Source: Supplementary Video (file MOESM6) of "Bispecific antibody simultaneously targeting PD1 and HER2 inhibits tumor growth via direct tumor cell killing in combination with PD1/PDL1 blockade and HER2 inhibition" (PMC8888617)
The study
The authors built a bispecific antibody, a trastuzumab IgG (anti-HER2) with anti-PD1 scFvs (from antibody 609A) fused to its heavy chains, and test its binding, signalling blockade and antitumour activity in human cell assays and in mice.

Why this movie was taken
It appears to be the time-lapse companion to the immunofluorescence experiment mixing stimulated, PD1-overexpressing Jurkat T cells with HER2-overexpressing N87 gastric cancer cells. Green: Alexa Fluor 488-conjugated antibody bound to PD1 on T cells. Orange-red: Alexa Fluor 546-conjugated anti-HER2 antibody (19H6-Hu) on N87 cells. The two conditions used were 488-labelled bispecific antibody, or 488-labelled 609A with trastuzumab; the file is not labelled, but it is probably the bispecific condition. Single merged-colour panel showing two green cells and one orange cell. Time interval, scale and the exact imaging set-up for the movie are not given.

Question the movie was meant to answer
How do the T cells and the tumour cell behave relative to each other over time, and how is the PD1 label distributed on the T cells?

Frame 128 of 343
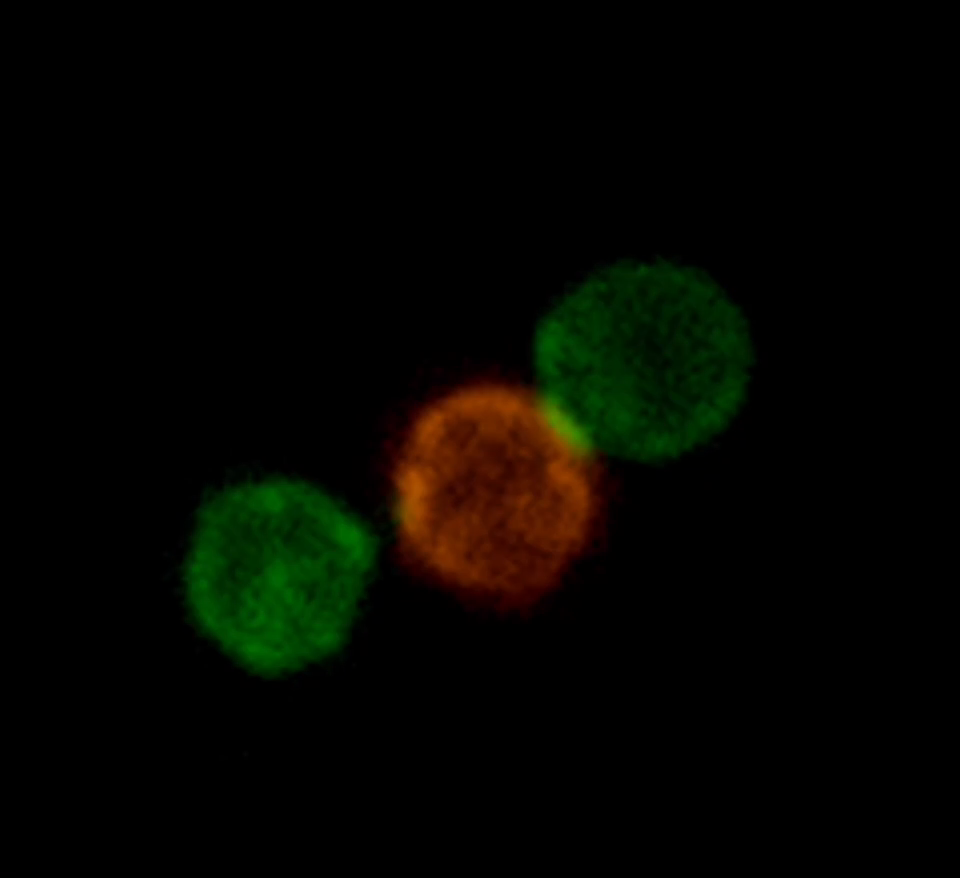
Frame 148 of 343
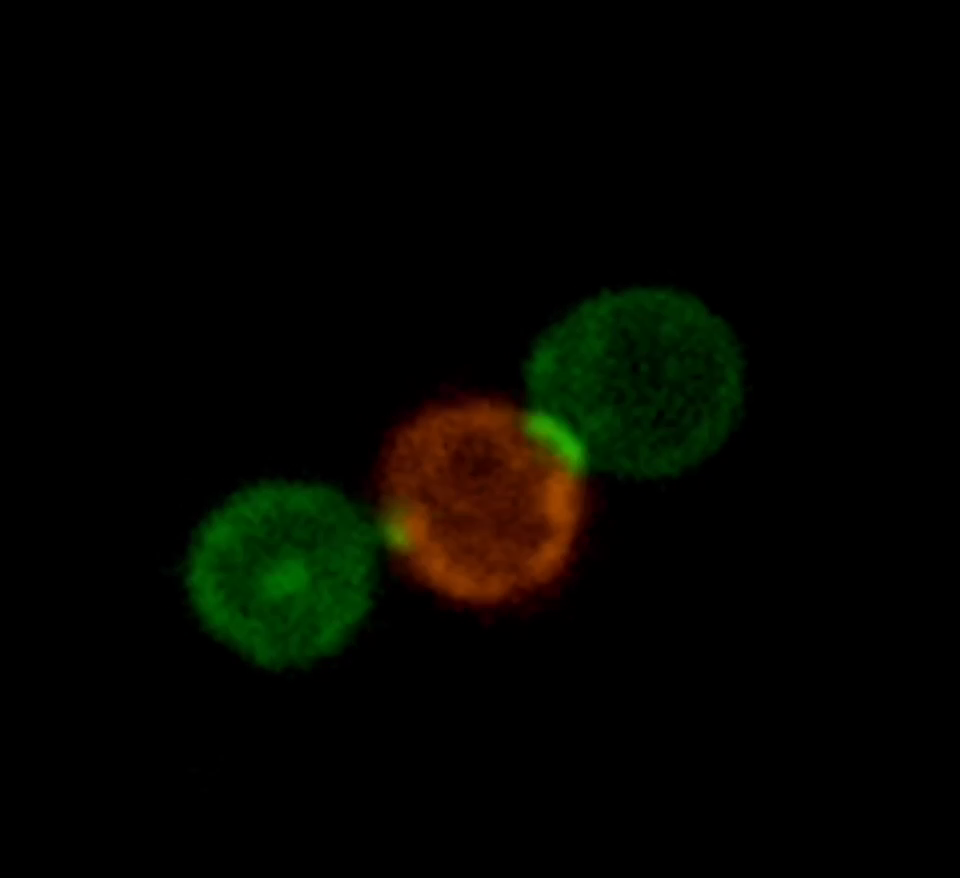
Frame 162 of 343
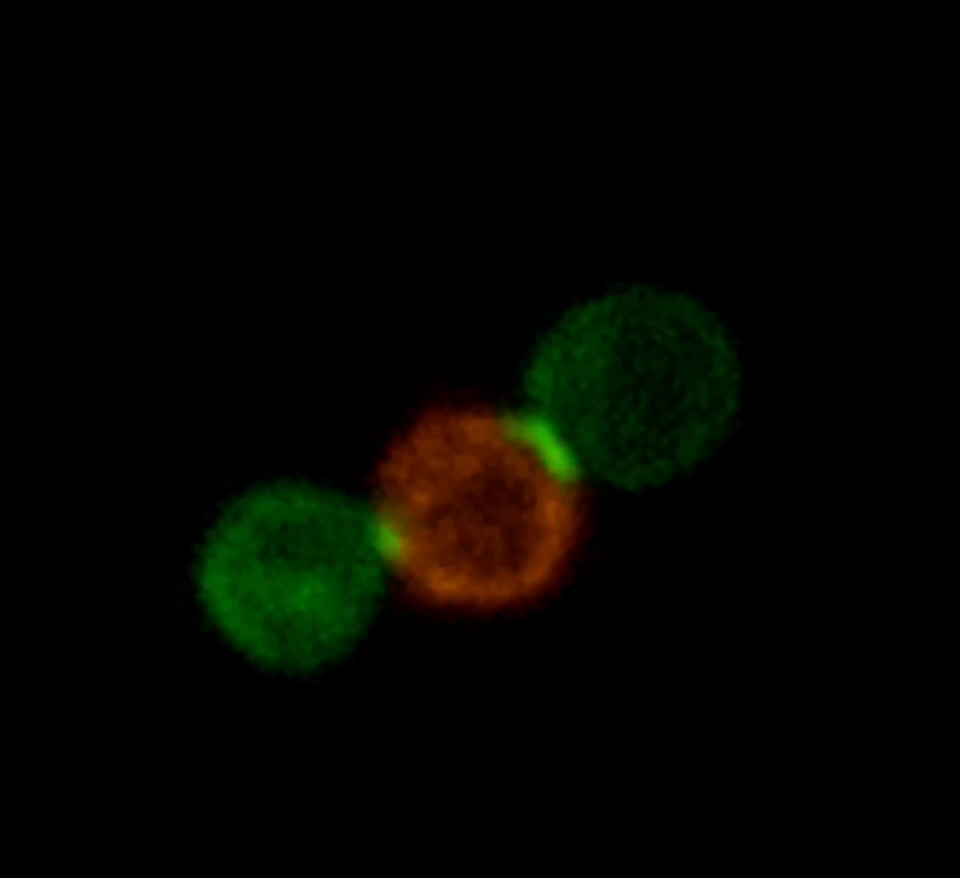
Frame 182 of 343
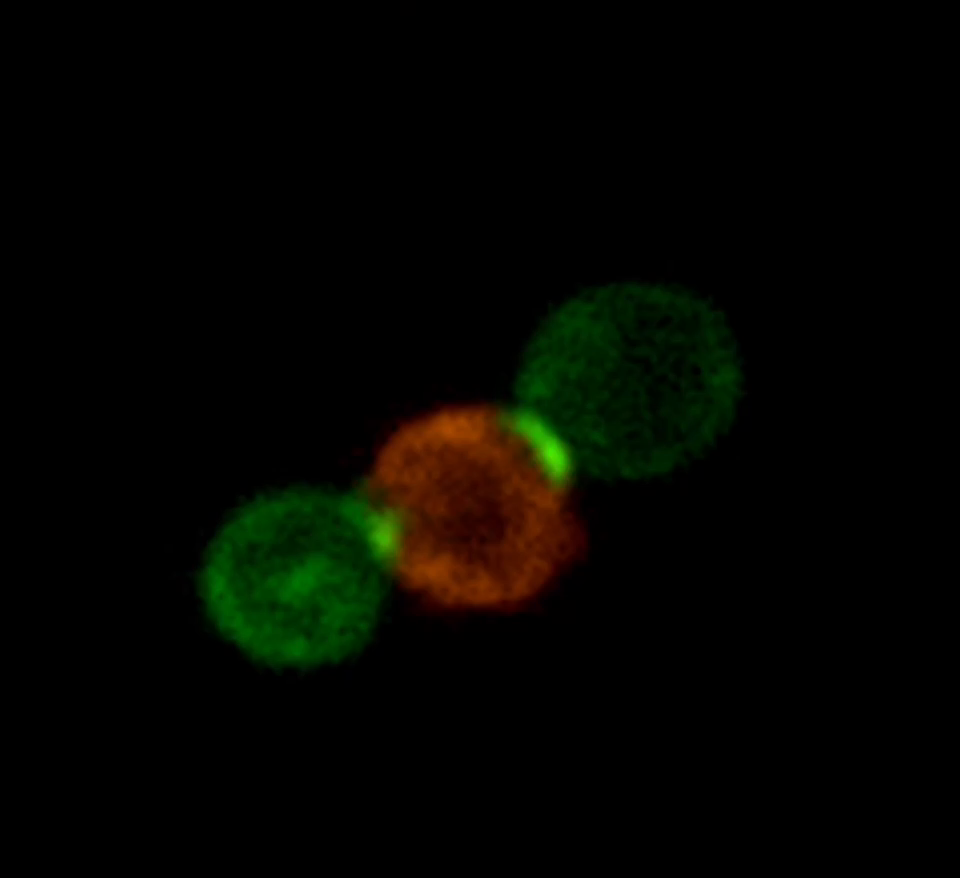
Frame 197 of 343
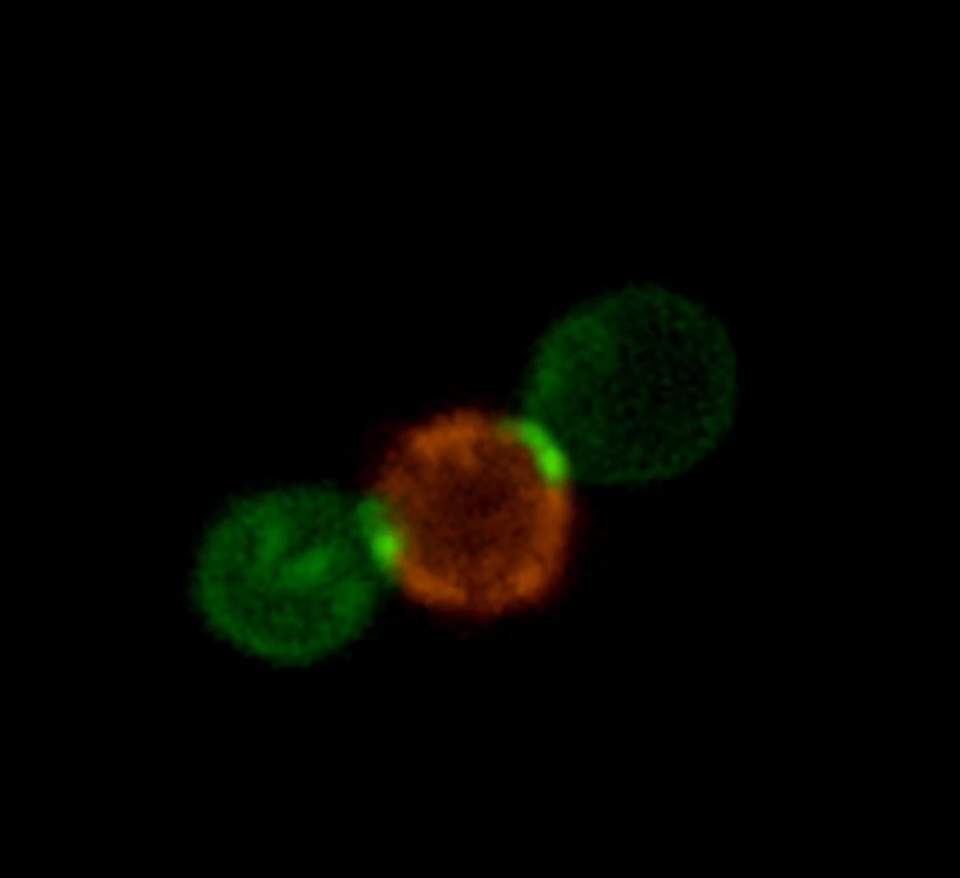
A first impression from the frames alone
PD1 concentrates strongly while HER2 does not co-accumulate and is often dimmer in the contact. Seen: both contacts become PD1-rich bands, yet HER2 forms no matching cap. The notes estimate it about a quarter to a third dimmer at the contacts in several middle frames. A simple two-sided bridge between mobile receptors predicts enrichment of both partners. Inference: HER2 may be in such excess, or so immobile, that only the T-cell partner redistributes. Other possibilities are that the 546 anti-HER2 antibody is sterically excluded from the narrow gap, that its signal is quenched by nearby dye (488 to 546 energy transfer would instead lower 488 signal), or that HER2 is locally lost. One-sided redistribution would identify the scarcer, more mobile receptor as the one the antibody reorganises.

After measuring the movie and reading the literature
T-cell label caps the contact; HER2 does not
On one filmed cancer cell, at both places where a bridging antibody holds a T cell against it, the antibody-tagged PD1 of the T cell piles up while the tagged HER2 of the cancer cell forms no matching pile and looks about a quarter dimmer; why is untested.

What cannot be tested comes first: nothing in these files measures HER2 mobility, receptor numbers or label access, and no control movie exists (all three are the bispecific condition). The cause is therefore inference.

What is seen is solid but narrow. In the main movie, one tumour cell is held by two T cells. As the green label gathers into a band at each contact, HER2 forms no matching cap at 2 of 2. Before the bands, the HER2 rim facing the T cells was as bright as or brighter than the free rim: 1.11 on one side and 1.45 on the other, where a HER2 patch already sat. From frames 156 to 291 both average about 0.75, and in 13 of 16 measurements the contact is dimmer than every same-sized stretch of free rim. The dip begins near frame 141 on one side and 170-184 on the other, later than first read.

Display artefacts matter. The movie has 23 distinct images. Where green clips, it spills into red, as an isolated T cell shows. Red bars at the brightest contacts of the companion movies cannot be read as HER2. In the main movie red is lowest where green is low, arguing against green hiding red; in several other cells red does fall with green, so this is not fully closed.

Elsewhere, 0 of 5 further tumour cells show HER2 above the free rim in the highest readable green bin, but all five contact cores are clipped, so a cap there could be missed. Measurements against: one cell reaches 1.07 in a middle bin, one reads up to 1.34 at low green beside a touching tumour cell, one recovers from 0.73 to about 1.0, and one was already dim before its band. The dip is thus not a repeated finding.

The best reading of the missing cap is one-sided capture: mobile PD1 drains in while HER2 is too abundant or too slow to be gathered. Abundance suffices only if captured PD1 is small beside the HER2 already there. Only HER2 carrying the 19H6 antibody is visible, and the green dye is on the bispecific, not PD1. Patchy rims, rotation and rounding are strong rivals for the dip.

The paper reports PD1 synapses but, in the text read, not HER2 at the contact; its HER2 panel shows no cap. The nearest paper opened finds HER2 clustering on fluid bilayers, and FcRH5 clusters at cell contacts. What is left as new is the absence of a HER2 cap on a live cell under a PD1 bridge: a modest contrast needing an intracellular HER2 tag, photobleaching recovery and a membrane marker.

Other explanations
(1) Label access: HER2 carrying the bulky bivalent 546 antibody kept out of the gap while unlabelled HER2 gathers. For: the main dip appears with the band. Against: modest, and not clearly repeated. Untestable here. About 20%. (2) Geometry, focus, rotation, patchy rim: the tumour cell shrinks from about 40,000 to 34,000 px2 and its HER2 patch shifts; N87 cells without contact in the Fig. 5d control are uneven (by eye). Against: both sectors fall to the bottom of the free rim as the green band forms. About 20% for the missing cap, about 50% for the dip. (3) Display suppression of red under green: in the main movie red is 0.66 in low-green and 0.85 in high-green contact pixels, opposite to suppression. But in four other-movie cell sets red falls with green (0.93 to 0.82; 0.89 to 0.82; 1.06 to 0.79; 1.34 to 0.89), so it is not fully excluded. About 10%. (4) Energy transfer or quenching: 488-to-546 transfer should not dim directly excited 546; self-quenching untested; <5%. (5) HER2 internalisation or transfer: T cells show no red beyond overflow; <5%.

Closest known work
Nearest opened: PMC12146755 (passages): HER2xCD3 engagers cluster HER2 in the synapse centre on lipid bilayers; there HER2 is a mobile tethered ectodomain, and the authors note bilayers lack ligand immobilisation. Left as new: a PD1 bridge to native HER2 on a live tumour cell with no visible HER2 cap. PMC5357723 (opened, passages): FcRH5xCD3 bispecific clusters the target at cell-cell contacts and excludes CD45; differs in that the target co-clusters. PMC10602533 (opened, passages): another PD-1/HER2 bispecific crosslinks cells; receptor distribution not found in the passages read. PMC7279600 (opening only): HER2 anti-correlated with focal adhesions. PMC8112205 (opening only): ligand mobility in adhesion theory. PMC8888617: the source, read.

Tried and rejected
Reading red in clipped contacts: rejected, green overflow leaks into red, then blue. R minus B correction: rejected, overflow enters R before B and white pixels over-correct. First profile plot wrongly centred and first contact run seeded off-centre; both redone. First segmentation returned nothing. MOESM8 cell D is confounded by a touching tumour cell and reads 1.01-1.28 in the sector measure, often at the top of the free rim. An earlier count of 14 of 16 was wrong and is corrected to 13 of 16.

